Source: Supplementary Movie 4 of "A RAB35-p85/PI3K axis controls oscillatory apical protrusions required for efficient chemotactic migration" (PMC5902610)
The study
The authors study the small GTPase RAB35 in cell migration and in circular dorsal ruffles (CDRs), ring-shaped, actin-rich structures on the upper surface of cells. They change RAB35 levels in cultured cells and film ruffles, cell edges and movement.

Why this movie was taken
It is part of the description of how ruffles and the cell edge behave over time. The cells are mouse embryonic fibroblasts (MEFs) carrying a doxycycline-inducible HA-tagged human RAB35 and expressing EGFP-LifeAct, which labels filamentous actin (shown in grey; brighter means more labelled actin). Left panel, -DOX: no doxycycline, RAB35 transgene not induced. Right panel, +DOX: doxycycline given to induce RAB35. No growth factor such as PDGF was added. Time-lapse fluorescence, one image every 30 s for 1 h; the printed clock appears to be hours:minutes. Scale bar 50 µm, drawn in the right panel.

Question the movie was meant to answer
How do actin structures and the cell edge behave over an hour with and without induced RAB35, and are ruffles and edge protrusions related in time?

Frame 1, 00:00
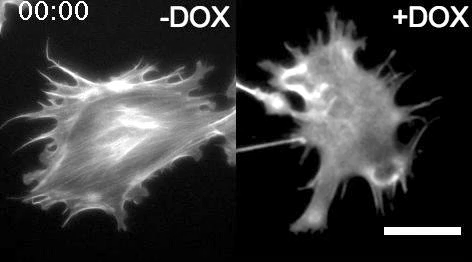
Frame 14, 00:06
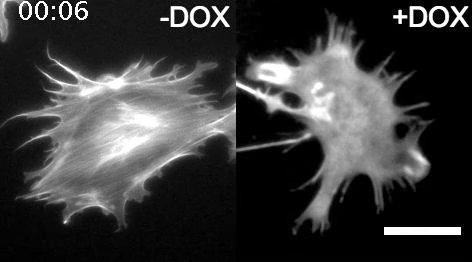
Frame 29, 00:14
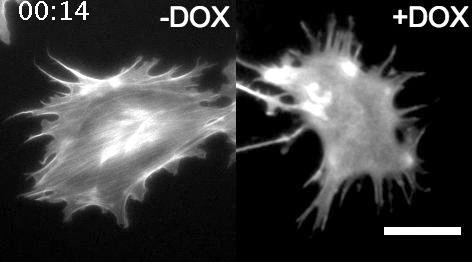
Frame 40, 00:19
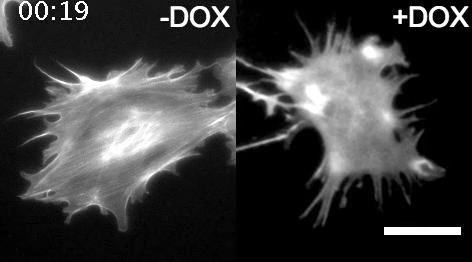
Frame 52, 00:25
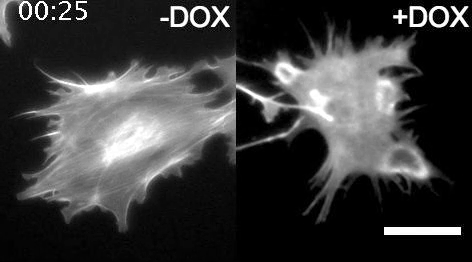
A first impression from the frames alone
Local ruffles cluster into cell-wide rounds separated by quiet periods. The notes stress separate local schedules, but few or no open rings are present around 00:08-00:13 and 00:34-00:37, and activity is lower around 00:54-00:56, while rings crowd into about 00:15-00:30 and 00:39-00:49 and restart at 00:58. The upper right site is among the first to open in the last three rounds, and the upper left opens late in the two middle ones. Inference: a weak global coupling (membrane tension, a shared actin/Arp2/3 pool, or diffusible signalling) may sit above local excitability. Chance clustering is possible with so few events.

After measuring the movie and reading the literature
Ruffle rounds: one clear lull, coupling unproven
In one RAB35-induced fibroblast the ring-shaped actin ruffles crowd into certain minutes with one clear lull between, but with only 11 ruffle starts this is not reliably more than independent spots, each repeating every 20 minutes or so, would give by chance.

The decisive tests first: with one cell and 11 ruffle starts, clustering is not reliably beyond chance, and longer recordings of many whole cells, which would settle it, are not available here.

Inducing RAB35 makes this fibroblast throw up actin rings at several places along its margin. The first reader saw cell-wide rounds separated by quiet periods. I scored five sites by eye, not blind, and by local actin excess.

Part holds. From about 8 to 13.5 min four of five sites are silent, while the upper left keeps a bright solid actin plate. All five then open between 14 and 21.5 min, four open between 38 and 45.5 min, and two restart at 57.5-58 min. Only that first lull, 1 of 3, is clear. During 34-38 min a ruffle cup is active on the thin left process, which may or may not belong to this cell; during 54-56 min the upper left ring stays open. The upper right is first in 3 of 3 rounds, but by a single frame in two. Brightness is stable and no frames repeat.

Does this need a coordinator? Sites recur every 18-25 min (38 min at the right), close to the authors' 20 min for one location (Fig. 3d). Sites of similar period stay in step for two or three cycles if they happen to start so. Shifting each site's trace independently keeps its rhythm: hand scoring is borderline (variance p=0.07, all-off p=0.045), onset clustering p=0.09-0.16, and the continuous signal p=0.14 without the upper left and 0.87 with it. Two-frame scoring errors move the all-off p to a median of 0.06; adding the left process gives 0.21. Thresholds give 0.08-0.60. One distant pair, upper right and lower left, rises together (r=0.73), p=0.09 after correction; the upper left tends to run opposite. A tightly shared gate would have been caught in 60 of 60 simulations, so tight synchrony is unlikely; weak coupling stays open.

Movie 6 shows adjacent areas pulsing with silent gaps, as published. RAB35 cells in Movies 2 and 16 look active in nearly all sampled frames, untested.

The passages I read of the paper and its supplements describe peripheral waves and local oscillation, not timing between sites. Bernitt et al. 2015, the nearest paper, already reports periodic local ruffles in fibroblasts and proposes a limiting species; Dictyostelium shows weak and strong oscillator coupling. I judge independent local rhythms most likely (60%), weak coupling possible (20%). Membrane tension and shared pools are untested.

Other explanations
(a) Weak cell-wide coupling (tension, shared actin or another limiting species, diffusible signal), about 20%. For: UR-LL on opposite sides; direction of the hand-scored tests. Against: none robust to scoring error, threshold or a sixth site; UL tends to run opposite; an open ring in the third lull; no tension or signalling readout. A shared limiting pool on its own would more naturally make sites compete.
(b) Local travel or splitting of rings making neighbours look coordinated, about 15% as main cause. For: the UR ring travels along the upper edge and the LR ring splits at about 28-31 min. Against: UR and LL are far apart; R-UR and R-LR correlations are near zero.
(c) External trigger common to cells on the dish (medium refresh, illumination), about 5%. For: Movie 6 on-times resemble these rounds (r=0.54). Against: shuffle p=0.07, and the two movies need not come from the same run; Methods report medium refreshed before imaging.
(d) Bleaching or spliced frames: excluded as main cause.

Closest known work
Nearest: PMC4289068 Bernitt 2015 (opened, keyword passages): fibroblast CDRs reappear periodically at one place with a cell-specific frequency and recovery time that grows with size; several CDRs at once on one cell; limited availability of a reactive species proposed to dominate on random-shaped cells. Same: local recurrence and a possible shared limit. Left as new: only whether separate sites on one cell are timed together, which this movie does not settle.
PMC5902610 (source, keyword passages): local recurrence of about 20 min, multiple peripheral CDRs; no between-site timing.
PMC5481797 Bernitt 2017 (opened, keyword passages): mass-conserving bistable model; periodic patterns only under confinement. No multi-site timing in passages read.
PMC4758609 (opened, keyword passages): Dictyostelium actin oscillators weakly coupled in wild type, cell-wide synchrony after acute Gβ loss, tested by phase analysis of sectors. Same idea, shown properly; other organism and structure.
PMC5904302 (abstract only): review of cortical rhythms and coupling.

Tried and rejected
Closed-hole ring detectors missed dim lower right rings and open cups, so were not used for statistics. Bright area against cell median was swamped by the upper left actin. A max-over-pairs correction on raw r for UR-LL gave p=0.013 but does not standardise pairs with different nulls; replaced by min-p, 0.09. Movie 2 dark-patch area gave no rhythm but pools cells and has no positive control. Movie 4 v Movie 6: r=0.54, p=0.07. Spread area follows ruffling (r=0.53 within 12 min lag, best-lag shift p=0.05): borderline, post hoc, not pursued. Movie 15 was opened by mistake for a wild-type movie.

